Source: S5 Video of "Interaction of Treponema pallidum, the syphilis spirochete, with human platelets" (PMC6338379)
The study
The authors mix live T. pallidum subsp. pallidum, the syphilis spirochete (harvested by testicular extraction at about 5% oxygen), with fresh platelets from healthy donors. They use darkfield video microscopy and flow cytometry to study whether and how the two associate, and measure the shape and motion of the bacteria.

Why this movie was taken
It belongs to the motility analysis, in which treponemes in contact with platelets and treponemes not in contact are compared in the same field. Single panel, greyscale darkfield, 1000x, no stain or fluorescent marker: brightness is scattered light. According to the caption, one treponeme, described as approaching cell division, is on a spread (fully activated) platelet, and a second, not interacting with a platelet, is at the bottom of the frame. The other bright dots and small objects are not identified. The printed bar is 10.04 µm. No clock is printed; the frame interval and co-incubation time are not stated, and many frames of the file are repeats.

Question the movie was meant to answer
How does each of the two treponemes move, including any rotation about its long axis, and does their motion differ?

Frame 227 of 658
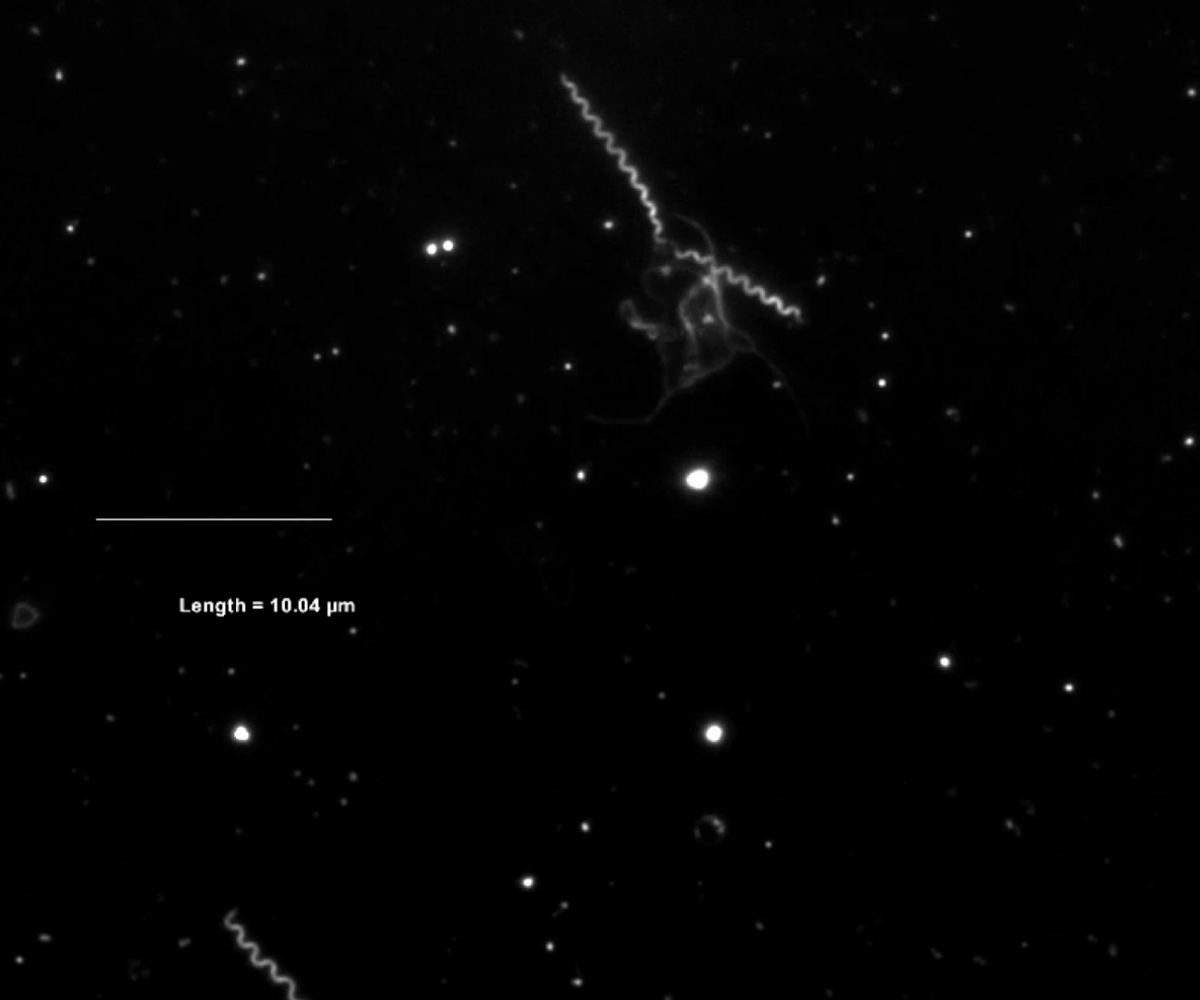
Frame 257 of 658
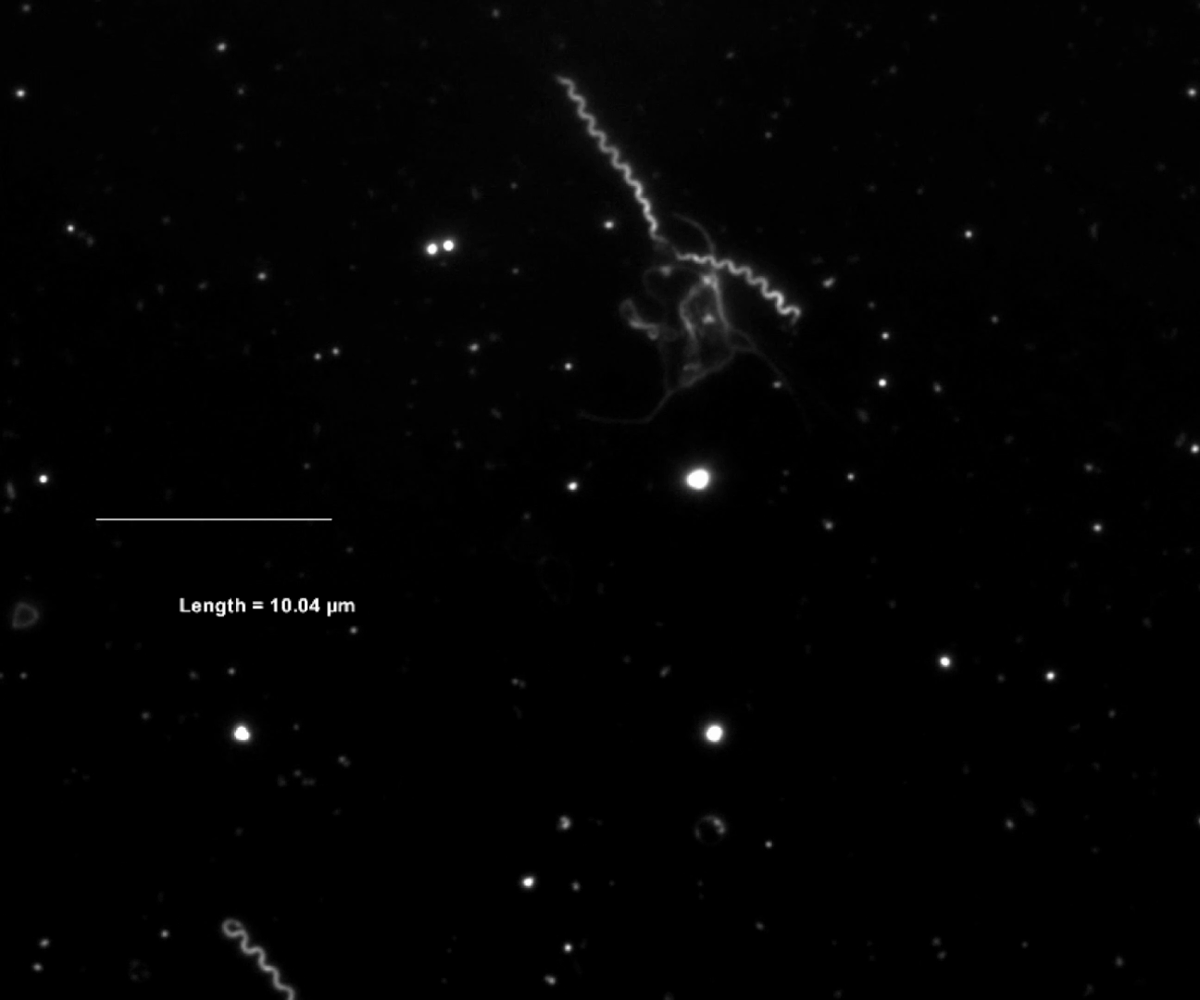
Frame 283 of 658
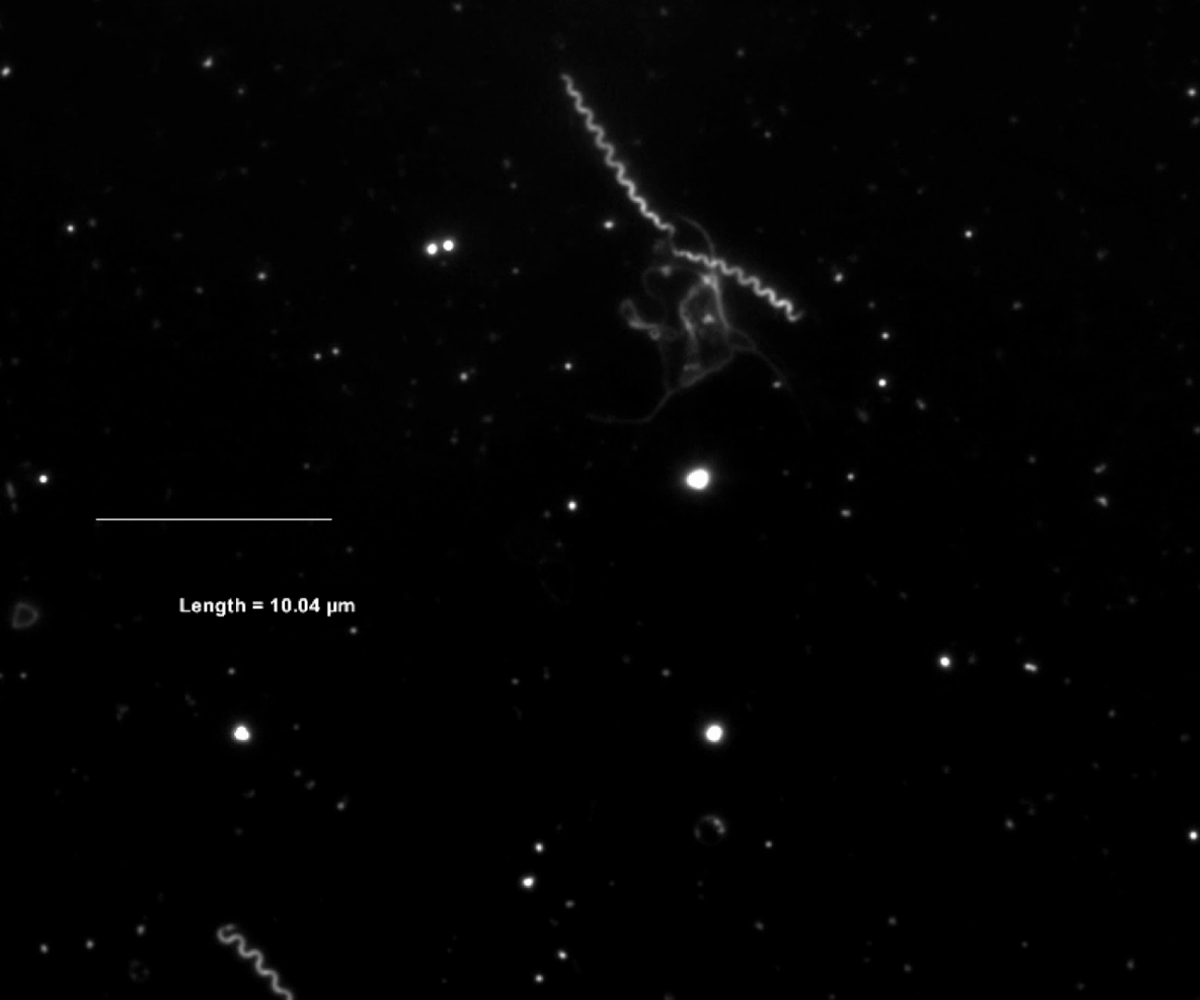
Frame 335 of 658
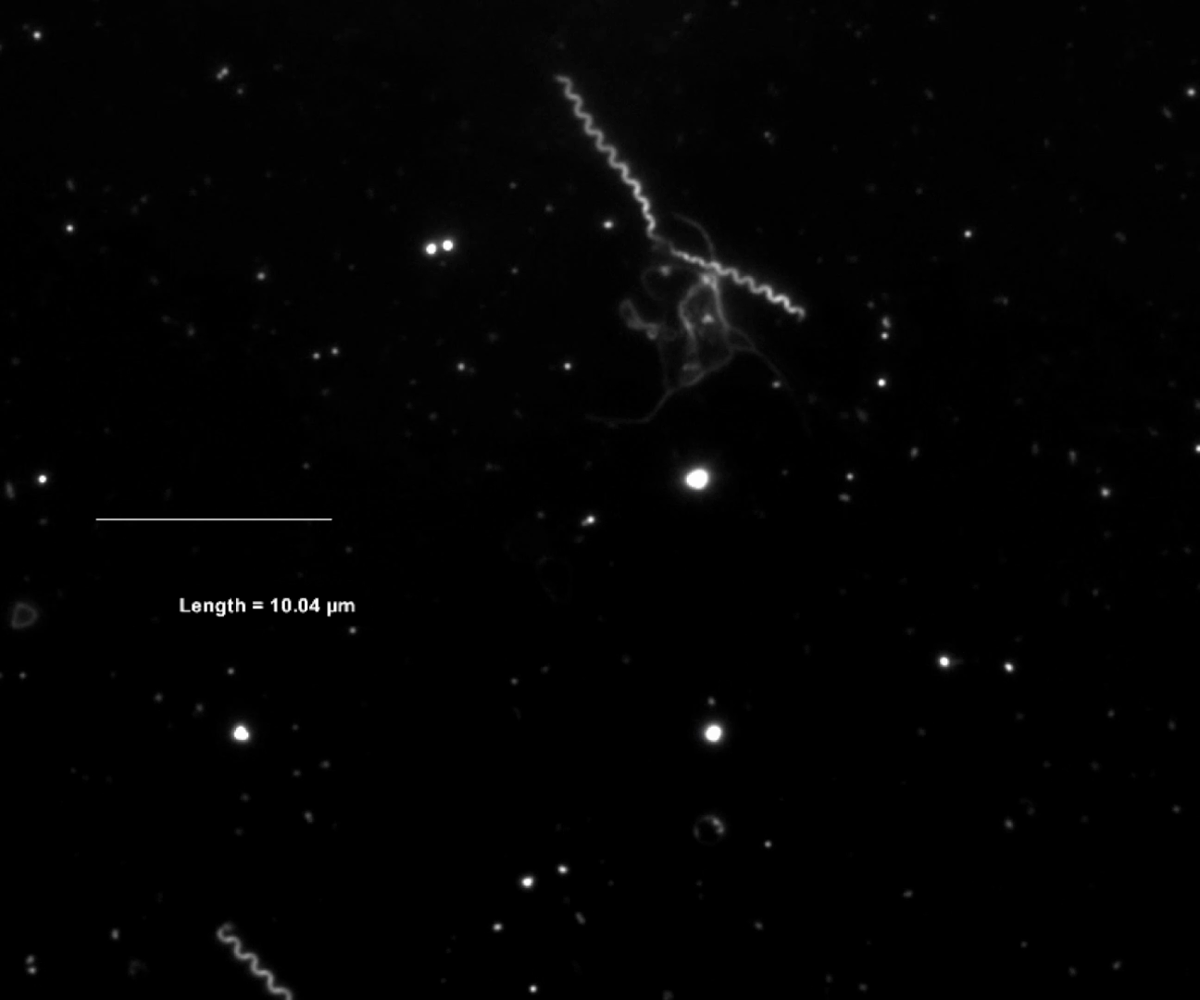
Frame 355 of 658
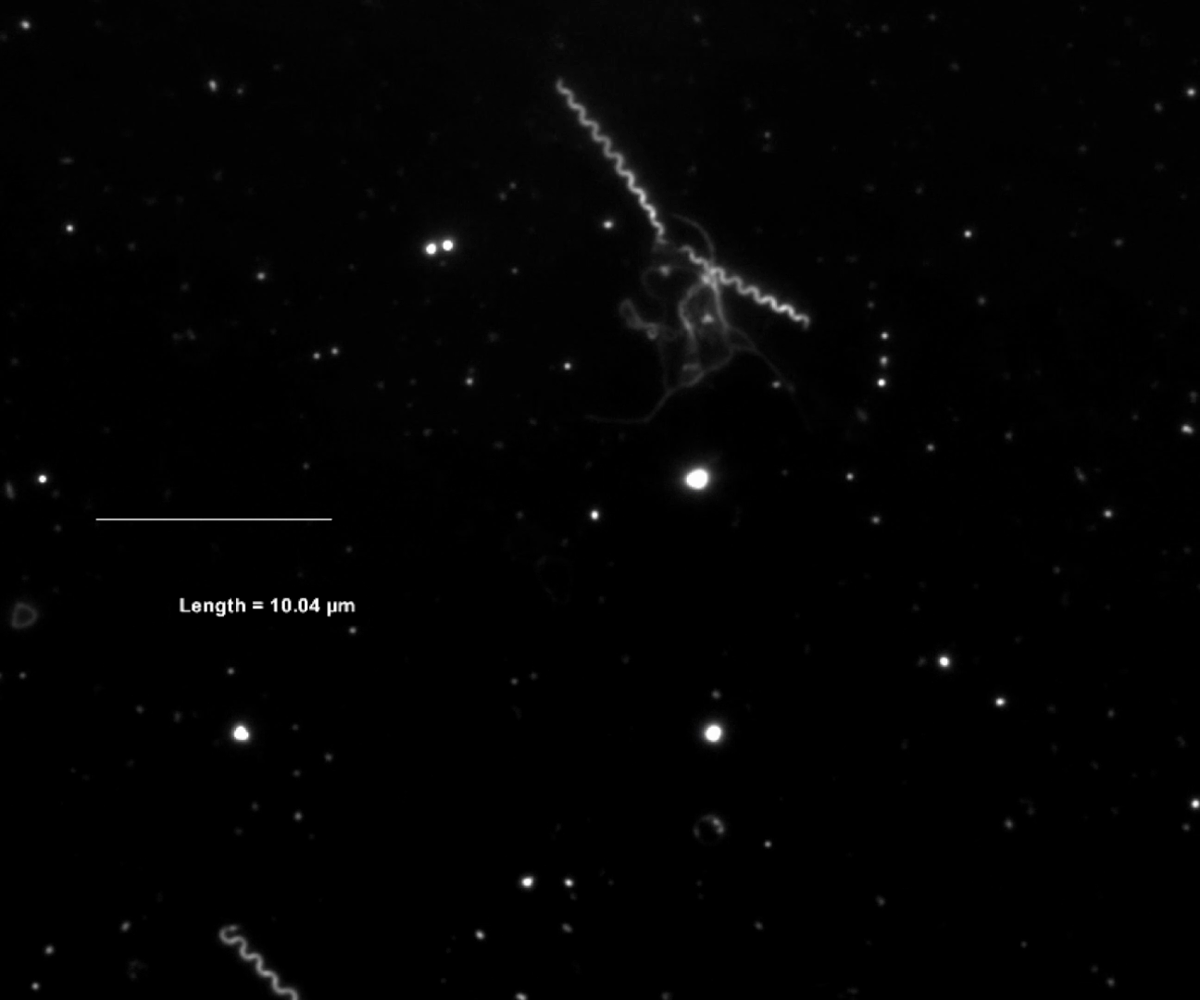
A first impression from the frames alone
Waves in the two halves converge on the link and neither half is seen to reverse. Seen: crests run from each free tip toward the link almost throughout, about 27 wavelengths in the outer arm and 21 in the platelet-side arm, with no reversal noticed in either. The free cell in the same field reverses repeatedly. Established: spirochete motors sit near the poles and can turn both ways, and opposite-sense turning at the two ends is needed to roll an undivided cell one way. Inference: each old pole drives its own half. Motors at any new poles by the link either are not yet built, or turn in a compatible sense. If waves give thrust, the halves push apart and load the link, which could both stall the pair and help it separate. Alternative: this is one undivided cell locked in a flexing state, with the link only a tilted bend.

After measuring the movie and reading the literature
Two halves of a dividing spirochete counter-drive
In one syphilis bacterium that its authors describe as about to divide, body waves run from both free ends towards the thin middle link for the whole clip with no sustained reversal seen; whether the halves are one cell or two touching cells, and what drives them, was not tested.

The cause behind this pattern could not be tested: darkfield shows no motors, septum, membrane or force, and only one linked specimen exists in these movies.

What is seen is firm. A treponeme at the edge of a spread platelet, described by the authors as approaching division, has two helical arms meeting at a faint thread. In 1 of 1 such specimen, kymographs show crests running from each free tip to the link throughout. The outer arm passes 27.2 wavelengths and the platelet-side arm 21.6. Along a path through both arms the wave direction flips at the link. No sustained reversal appears; a few backward steps of up to 0.42 rad do, and one large step per outer-arm window, across skipped images, could be read either way. The same measure finds clear reversals in the free cell, and image-to-image steps are small enough that sampling does not create the direction.

Controls support part of the claim. None of three single platelet-bound cells converges, but only one, in S3, is readable along its whole length. That same cell keeps one direction for most steps, so rarity of reversal is not a mark of division. The other two gave unequal counts at their two ends, in poor data; unequal rates alone therefore do not prove two drives. In the linked specimen the opposite sign is the stronger evidence, together with no detectable phase locking.

The best reading is two separately driven units, most simply each powered from its free pole. Whether they are daughters of one cell is uncertain. A bridge brighter than blank background spans the gap in every image, but a platelet blob lies beside it and no control path was measured. Two short cells held by neighbouring tips would look much the same. One undivided flexing cell is less likely but lacks its proper control, a flexing cell away from platelets.

Thrust, load on the link, stalling and help with separation are inference. If the waves were body roll the link would take about 49 turns; if gyration, none.

The paper uses this movie to say that the bound cell rotates faster, and pools rates per treponeme. Figs 5 and 6 and S2 Table were opened; the other figures and tables were not. The nearest opened related work places a flagellar positioning protein at midcell in dividing Borrelia and, in the passages read, describes no opposed waves. Searches found none, but they cover titles and abstracts of open papers only.

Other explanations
1. Two separate treponemes held by adjacent tips at the platelet margin, about 32%. FOR: each arm is about a short cell long (~8.2 and ~6.0 um from a check endpoints; paper mean 9.56 um on platelets); both inner ends taper; tip contact is the paper's main mode; S3 clip 1 shows the same free-tip-to-platelet waves in a single cell. AGAINST: a faint bridge spans the gap in all images (no control path) and the authors call it one cell.
2. One undivided cell locked in a flexing state with a tilted bend, about 17%. Established: motors at the two ends can turn in senses that flex rather than run a spirochete. FOR: predicts opposite waves in the halves; unequal end counts also appear in poorly read single cells. AGAINST: thin dim link, no state change over 20+ cycles, 0 of 3 single platelet-bound cells converge. Off-platelet flexing cells were not available, so the key control is missing.
3. Aliasing or repeated frames, below 3%. AGAINST: step sizes and their growth with skipped images; free-cell positive control. It can still hide a very brief reversal.
4. Platelet contact sets the inner arm's direction or slows it. Not tested; could accompany any reading above. S3 clips 1 and 2 show that platelet-bound cells can run either toward or away from a given free end.

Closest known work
Nearest opened: PMC6338379 (source) has the same movie and reports faster rotation of this cell. Left as new: opposite wave directions in the two halves, separate counts, and scarcity of reversal, in one specimen.
PMC13712777 (opened, passages): in Borrelia burgdorferi, FlhG sits at poles of newborn cells and poles plus midcell of dividing cells; nascent flagella must be assembled as new poles form. Same: flagellar assembly linked to the division site. Differs: other genus, localisation and structure; no daughter waves in the passages read.
PMC8609358, PMC11750108, PMC12413778: search openings only, not opened; no dividing-cell wave directions there.
The primary papers on spirochete running and flexing were not retrieved; opposite-sense motors at the two ends are cited as established knowledge, and flexing with opposed waves may already be described there.

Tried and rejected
- Aliasing as the cause of direction: rejected.
- Phase locking across the link: not detected; the raw r=0.25 falls to 0.09 once steps across skipped images are removed.
- Unequal rate as proof of separate units: weakened, because poorly read single cells also gave unequal end counts.
- First field of this file (frames 1-225): wobbling cell, weak signal, 62-71% of steps one way; not usable as a control.
- S4 clip 236-700: every fifth frame only, title overlay and another clip partly included, middle unreadable (one middle window -3.0, others 0.9-12); weak.
- S3 clip 2: middle windows near zero from platelet overlap; only ends usable.
- S1, S2, S6: viewed, not measured (coiling, fast-moving or small cells).
- Checks failed on script errors and a check on memory; redone in checks.
- Not run: control path for the bridge brightness, excursion test on S3 clip 1, displacement of the arms.

